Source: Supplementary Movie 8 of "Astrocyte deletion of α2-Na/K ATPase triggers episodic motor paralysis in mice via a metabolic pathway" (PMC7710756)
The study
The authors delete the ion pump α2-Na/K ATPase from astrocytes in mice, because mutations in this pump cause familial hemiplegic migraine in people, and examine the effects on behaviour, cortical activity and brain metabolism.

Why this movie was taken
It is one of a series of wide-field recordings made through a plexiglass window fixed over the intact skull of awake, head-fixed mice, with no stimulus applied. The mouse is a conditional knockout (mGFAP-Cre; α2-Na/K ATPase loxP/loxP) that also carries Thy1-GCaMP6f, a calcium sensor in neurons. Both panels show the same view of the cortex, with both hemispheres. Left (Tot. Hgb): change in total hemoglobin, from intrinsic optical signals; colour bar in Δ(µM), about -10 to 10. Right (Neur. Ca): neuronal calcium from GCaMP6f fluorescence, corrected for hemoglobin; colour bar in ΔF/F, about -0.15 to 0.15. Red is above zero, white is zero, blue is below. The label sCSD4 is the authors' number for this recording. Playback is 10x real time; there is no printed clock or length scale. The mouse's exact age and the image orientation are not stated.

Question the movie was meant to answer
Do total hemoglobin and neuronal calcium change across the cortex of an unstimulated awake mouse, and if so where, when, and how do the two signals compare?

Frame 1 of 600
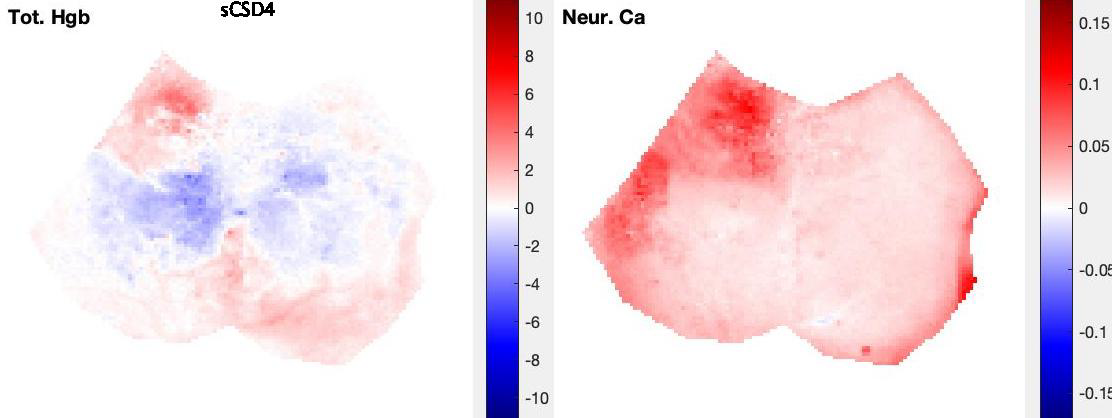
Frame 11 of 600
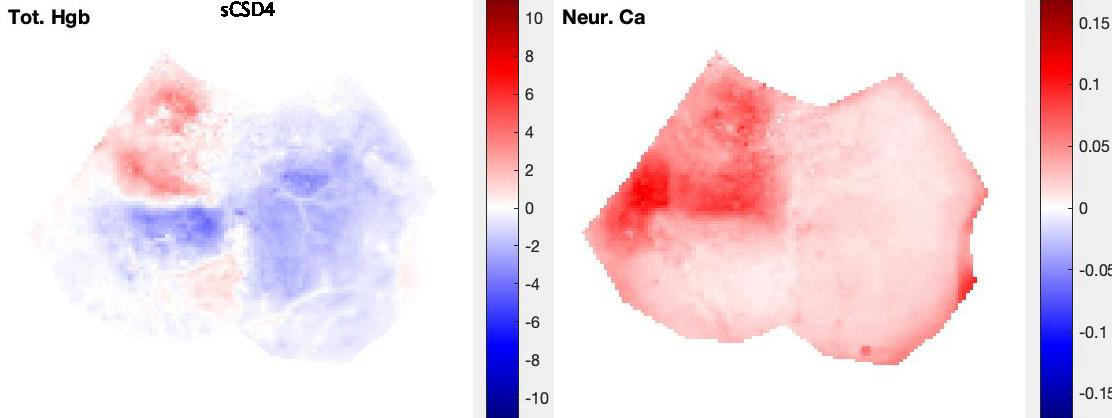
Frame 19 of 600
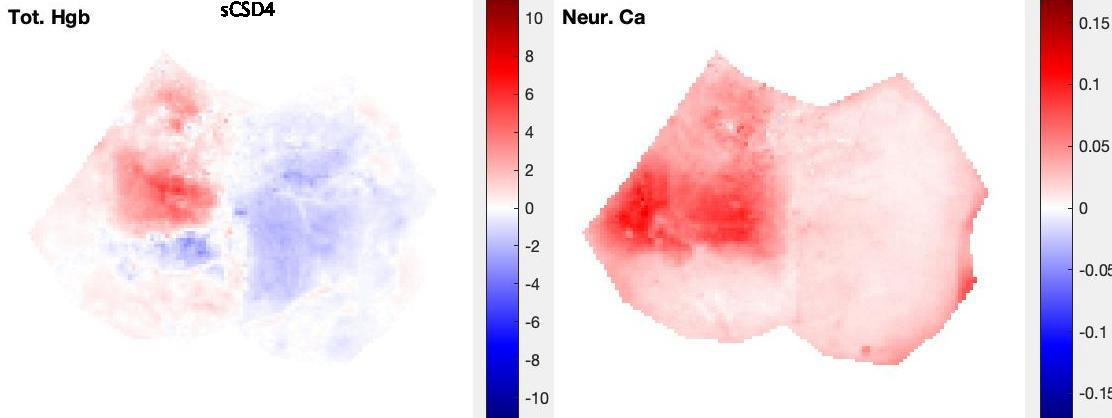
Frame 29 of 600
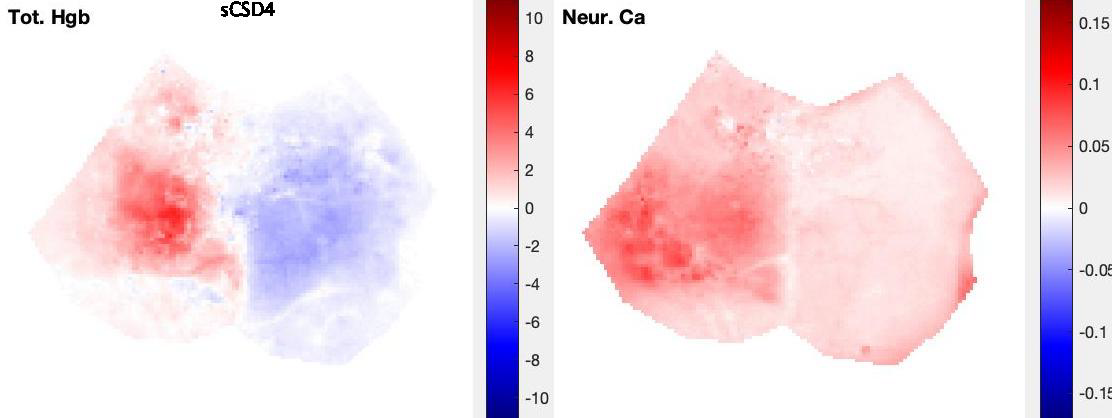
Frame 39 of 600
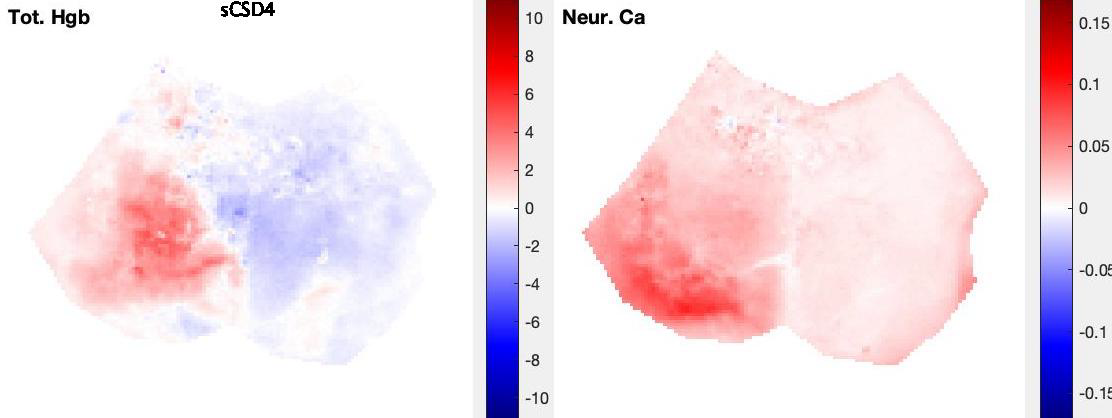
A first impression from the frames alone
Calcium after the wave settles below its own pre-wave level, in a way trend removal alone does not predict. Seen: far-end tissue has about 30 frames before the front arrives. Its calcium then reads slightly above zero, roughly +0.01 ΔF/F. After the wave it sits near -0.02 (frames 205-281), then climbs to about +0.02 or more by the end. Arithmetic: if a flat trace carries one early bump and a straight line is removed, the frames before the bump should read lowest, roughly -0.03 for a bump this size. Here they read positive. The notes credit the later negative values to trend removal; these early frames suggest that account is incomplete. The opposite hemisphere has a similar but weaker curve (about +0.015, -0.006, +0.01), so bleaching or another curved drift explains part. Inference: the wave-side excess, perhaps 0.03, could be a lasting fall in resting calcium or firing, a lasting change in sensor brightness, or raised activity before the wave. Values are read from the colour scale, so the size is rough.

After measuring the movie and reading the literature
Calcium after the wave: drop mixed with drift
After a spontaneous brain wave the calcium signal reads lower than before it; in this recording a similar drop appears where no wave passed, but one other recording of the same mouse, with a longer baseline, shows an extra drop in the tissue the wave crossed, whose cause and duration are untested.

What could not be tested comes first: undetrended fluorescence, recordings without a wave, and electrical activity in the wave hemisphere are all absent. Cause and duration therefore stay open.

A spreading depolarization floods neurons with calcium and then usually silences them. The first reader saw that the last tissue reached in sCSD4 reads positive before the wave, negative after it and positive at the end, and argued that removing a straight line cannot do this. The pattern is there: +0.016, -0.021, +0.020 ΔF/F. A line was removed from each pixel, and a flat trace with one bump would instead read -0.008, -0.004, +0.003. The arithmetic holds.

The inferred wave-side excess of 0.03 does not hold in this recording. The 'pre-wave' level is already falling before the front arrives, in both hemispheres, and the wave is under way at frame 1. The wave-free posterior rim of the opposite hemisphere drops 0.045, more than the far end's 0.037. With the rim as reference no lasting step is needed; with central or mirror cortex a step of -0.02 to -0.03 appears, but wave-free regions compared with each other differ as much. Central opposite cortex is largely a mirror image of haemoglobin, a crosstalk that single-wavelength correction can leave.

sCSD3, same mouse and hemisphere, has about 75 seconds of baseline. There, wave tissue falls 0.010 to 0.021 below the line joining early and late levels; wave-free mirror, rim and edge fall 0.002 to 0.003, but wave-free centre 0.012. Minima follow the wave's path, and depth tracks amplitude. Against this: the far end already dips to -0.009 just before arrival, the haemoglobin coefficient is uncertain, and part of the opposite hemisphere is outside the mask.

So the clean count is 1 of 4 other movies, one mouse. sCSD7 is mixed: higher after than before in raw display, though below its own early-late line by about 0.02. sCSD5 and sCSD6 cannot be tested. I also withdraw 'reversible': a permanent step plus the removed slope fits sCSD3 well, and its late rise is nearly linear.

The paper plots these maps and uses them for speed; I found no description of the fall in what I read. Below-baseline calcium after a wave is known in awake Thy1 mice after injury, and upward post-wave calcium in Atp1a2 heterozygotes. What remains new is the setting, with one clean event. The reader was right to doubt trend removal alone; a lasting fall in resting calcium is neither shown nor excluded.

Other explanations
Linear-detrend artefact of a flat trace: rejected as sole cause in sCSD4 and sCSD3, wrong sign or size; about 0.05.
Shared drift, bleaching or light only: fits sCSD4 within reference uncertainty; in sCSD3 wave-free mirror and rim lack the curve. About 0.25 overall. A brightness-dependent drift could also mimic the amplitude correlation.
Haemoglobin crosstalk only: in the wave-free centre Ca-Hb correlation is -0.95 to -0.97 and correction removes most of the sCSD4 curve (-0.018 to -0.003); in the far end it changes only -0.039 to -0.035 (sCSD4) and -0.021 to -0.018 (sCSD3). The coefficient used (-0.0065 per µM) matches slow slopes, but the fast slope in sCSD4 is only -0.0035, so size is uncertain. About 0.1.
Lasting change in resting calcium or sensor brightness: not separable from a temporary fall after detrending. About 0.15.
Raised activity before the wave: sCSD3 far end is flat near zero for about 80 s, then dips to -0.009 at frames 86-110, before arrival, so no pre-wave rise; not testable in sCSD4. About 0.05.
Scattered light from the approaching wave: disfavoured, far-end signal falls as the front nears.

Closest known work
Nearest: PMC11782206 (opened in passages). Awake Thy1 calcium-reporter mice: a travelling calcium wave after cortical impact is followed by fluorescence below baseline, then Recovery; attributed to suppressed activity, and bleaching argued against with uninjured mice. Same: below-baseline calcium after a spreading wave. Differs: injury-evoked, minimum sought within 66 s, with controls.
PMC7262908 (opened in passages). Atp1a2 heterozygotes with G-CaMP7, KCl-evoked waves under isoflurane: post-wave traces 'generally appeared as upward curves'; minimum and slope did not differ from wild type. Same gene and shape; differs in evoked waves, anaesthesia, heterozygote.
PMC5003860 (opened in passages): haemoglobin crosstalk in wide-field GCaMP and limits of single-reflectance correction.
Left as new: only the setting, a spontaneous wave in an awake astrocytic α2-pump knockout, 1 clean event.

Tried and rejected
Failed runs redone: memory, array shape. Exponential drift fits (30-500 s) give a far-end step from -0.03 to +0.05, so cannot settle it. Scaling a wave-free reference by 1-2 flips the sign of the step, so abandoned. A check regions for sCSD5-7 missed the wave hemisphere; replaced in a check. The sCSD3 mask was amplitude-selected and covers only part of the opposite hemisphere; 18% of its pixels, against 76% in the wave hemisphere, fall below -0.01. 'Reversible' withdrawn: line-based shortfall cannot tell a temporary fall from a step. Literature searches covered open PMC titles and abstracts only.

